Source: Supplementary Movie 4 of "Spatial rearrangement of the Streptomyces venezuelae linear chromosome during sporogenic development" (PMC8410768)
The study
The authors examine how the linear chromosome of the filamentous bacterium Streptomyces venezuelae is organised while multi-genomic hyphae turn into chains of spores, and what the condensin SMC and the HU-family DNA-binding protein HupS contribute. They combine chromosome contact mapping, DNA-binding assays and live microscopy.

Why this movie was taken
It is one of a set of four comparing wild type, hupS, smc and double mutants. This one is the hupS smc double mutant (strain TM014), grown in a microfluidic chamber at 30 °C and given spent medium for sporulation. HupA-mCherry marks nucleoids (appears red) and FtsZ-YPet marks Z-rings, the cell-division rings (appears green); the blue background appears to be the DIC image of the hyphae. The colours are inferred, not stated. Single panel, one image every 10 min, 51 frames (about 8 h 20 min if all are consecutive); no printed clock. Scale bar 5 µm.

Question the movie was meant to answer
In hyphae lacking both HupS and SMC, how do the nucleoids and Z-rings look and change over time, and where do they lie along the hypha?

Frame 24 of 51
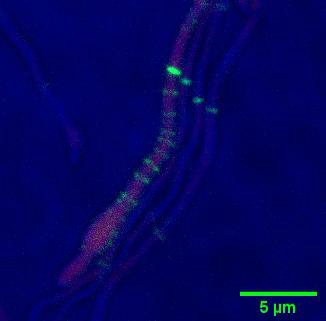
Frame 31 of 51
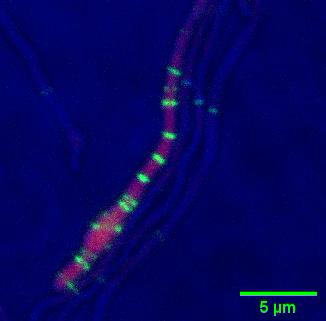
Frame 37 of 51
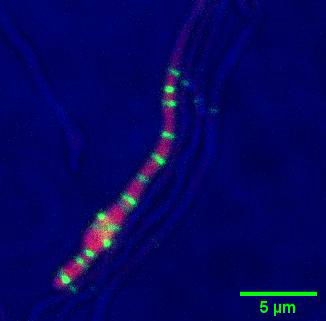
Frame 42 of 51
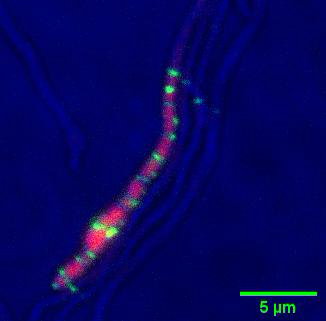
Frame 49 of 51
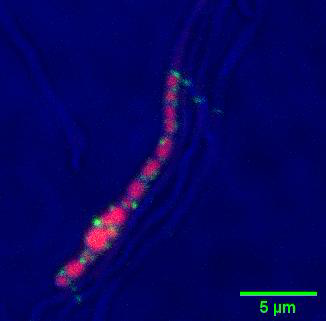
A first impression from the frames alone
Stalk and spore compartment diverge in both FtsZ and HupA as the basal ring dims. Frames: up to about frame 23-25 the stalk carries HupA-mCherry comparable to the future chain and at least one weak FtsZ-YPet band of its own (frames 18-25). Over frames 26-31 the basal ring falls to about half, the stalk band disappears and the ladder sharpens only on the tipward side. HupA then rises on that side while the stalk falls to a small fraction (about 6% at frame 51, from the notes). Inference: the basal ring may be closing a cross-wall, and that closure, rather than ladder assembly, may separate two compartments with different fates. The background does not explain this boundary. Alternatives are compartment-specific hupA expression, DNA or protein loss from the stalk, or a boundary set before the septum closes. The chain also outshines its stalk in wild type and hupS, so the contrast is probably part of normal sporulation.

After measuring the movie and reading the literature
Spore chain and its stalk part company
In the three sporulating Streptomyces filaments that could be measured, a DNA-binding protein brightened on both sides of an early division ring and then kept rising only on the spore-forming side, and this separation was not clearly timed by fading of that ring.

The tests that could show cause cannot be run on these movies: there is no wall dye, diffusible marker, DNA dye or promoter reporter, and only one hypha per strain. What follows is a description of order in time.

A sporulating Streptomyces hypha turns its tip compartment into spores and leaves a stalk. The reader proposed that in this hupS smc hypha the two separate as the basal FtsZ ring dims, perhaps because it is closing a wall.

The divergence is real. Stalk HupA matches or exceeds chain HupA to frame 24 (1.46 at frame 21, 1.07 at frame 24), then falls to 0.52 at frame 31 and 0.08 at frame 51. The stalk stops rising at about frame 24 and declines mainly after frame 33. FtsZ separates too, with a ladder sharpening only tipward at about frame 30. Bleaching alone cannot raise one side and lower the other.

The link to ring dimming is weak. The ring forms by frames 13-15; the log ratio turns at frame 21 (20-22), but the ring passes half its maximum only at frame 35, after an uneven decline. Neighbouring rings dim as well.

Divergence across a basal ring occurs in 3 of 3 measurable hyphae: this one, wild type and hupS. The smc movie gave no usable stalk. In wild type and hupS the ratio hardly correlates with ring brightness (0.10, 0.23), though the wild-type ring measurement is contaminated by a neighbour. Other results count against a tidy alternative. The ring had partly dimmed, to 0.74 and 0.63 of maximum, when the ratio passed 0.75 in the double mutant and hupS. The log ratio turned before the ladder's 25% rise in those same two hyphae, so ladder assembly is not shown to be the clock either. In the double mutant the stalk was already about twice as bright beside the ring at frames 15-20.

The best reading is ordinary sporulation: an early ring, probably a cross-wall, marks the place, and the sporulation programme continues only tipward. Closure, and whether the stalk loses DNA or makes less HupA, are untested.

The source paper shows a bright chain and dim stalk in wild type (Fig. 2C, Supplementary Fig. 7C), but no passage found discusses it. The nearest paper opened, PMC7968930, already places Z-ladders in the tip compartment. What may be new is only the delay of about 60-120 min between ring formation and the turn in HupA ratio, seen in one hypha of each of three strains.

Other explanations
1. Ring dimming reports closure, and closure triggers divergence (reader): about 0.15. For: ring at 0.74 and 0.63 of maximum at ratio 0.75 in double mutant and hupS; level correlation 0.72 here. Against: log-ratio turns before half-maximum here (f21 v f35); hupS ring never falls below half although its ratio reaches 0.27; correlations only 0.10 and 0.23 elsewhere; neighbour rings dim too. Closure itself was not tested: a wall can close at a different time from FtsZ dimming.
2. Early sealing, soon after the ring forms, with fates diverging later: not excluded and compatible with the best reading. For: 2-fold HupA step beside the ring at f15-20. Against: nucleoid placement gives the same step.
3. Bleaching, drift or focus as sole cause: about 0.03. A chain rises while its stalk falls under one illumination; background flat. Bleaching may add to stalk loss: log-slope -0.071 per frame (f35-51) v neighbours -0.034 (f21-51), different windows.
4. DNA or protein loss in the stalk: about 0.3 as contributor to the late fall; not separable from lower expression. HupA-mCherry is an extra copy on its native promoter.
5. Boundary set by regulators before the ring: untested. In hupS weak stalk-side rings form at f27-34 and fade without becoming a chain.

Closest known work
Nearest: PMC7968930 (opened, keyword passages). Wild-type S. venezuelae Z-ladders assemble 'in the tip cell compartment of sporogenic hyphae' (citing Schlimpert 2016, Schwedock 1997, not opened). Same: ladder restricted to a tip compartment, FtsZ-YPet time-lapse. Differs: no passage found comparing HupA on either side over time.
PMC8748795 (opened, passages): FtsZ at both cross-walls and sporulation septa; cross-walls matter for coordinated development. Differs: no stalk/chain timing found.
PMC4852455 (opened, passages): sporogenic compartment becomes the spore chain; parAB and ftsZ promoters induced in sporulating hyphae; extension stops near Z-ring formation. Differs: no stalk HupA found.
PMC4909990, PMC4990651 (search openings only): Streptomyces compartments and cross-membranes.
Left as new: only the order in time, a shared HupA rise after the basal ring has formed, followed by divergence.

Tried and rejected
Ring dimming as clock: not supported, but not excluded by three hyphae. Ladder formation as clock: not established, since the log-ratio turn came before the ladder's 25% rise in 2 of 3 hyphae. Ring breakpoint fit unstable here (f39, bootstrap 32-41), so half-maximum was used. Automatic wild-type crossing of 0.75 at f26, and the ring level quoted for it, is a false hit from an empty early stalk; the real crossing is f40. Wild-type ring window is contaminated by an adjacent ladder ring, and the hupS centreline jumps at s about 110 and 200, so only the regions near the ring entered its ratio. smc movie inspected without a measurable stalk. Not possible here: wall dye, bleaching test of exchange, DNA dye, promoter reporter, many hyphae per strain.

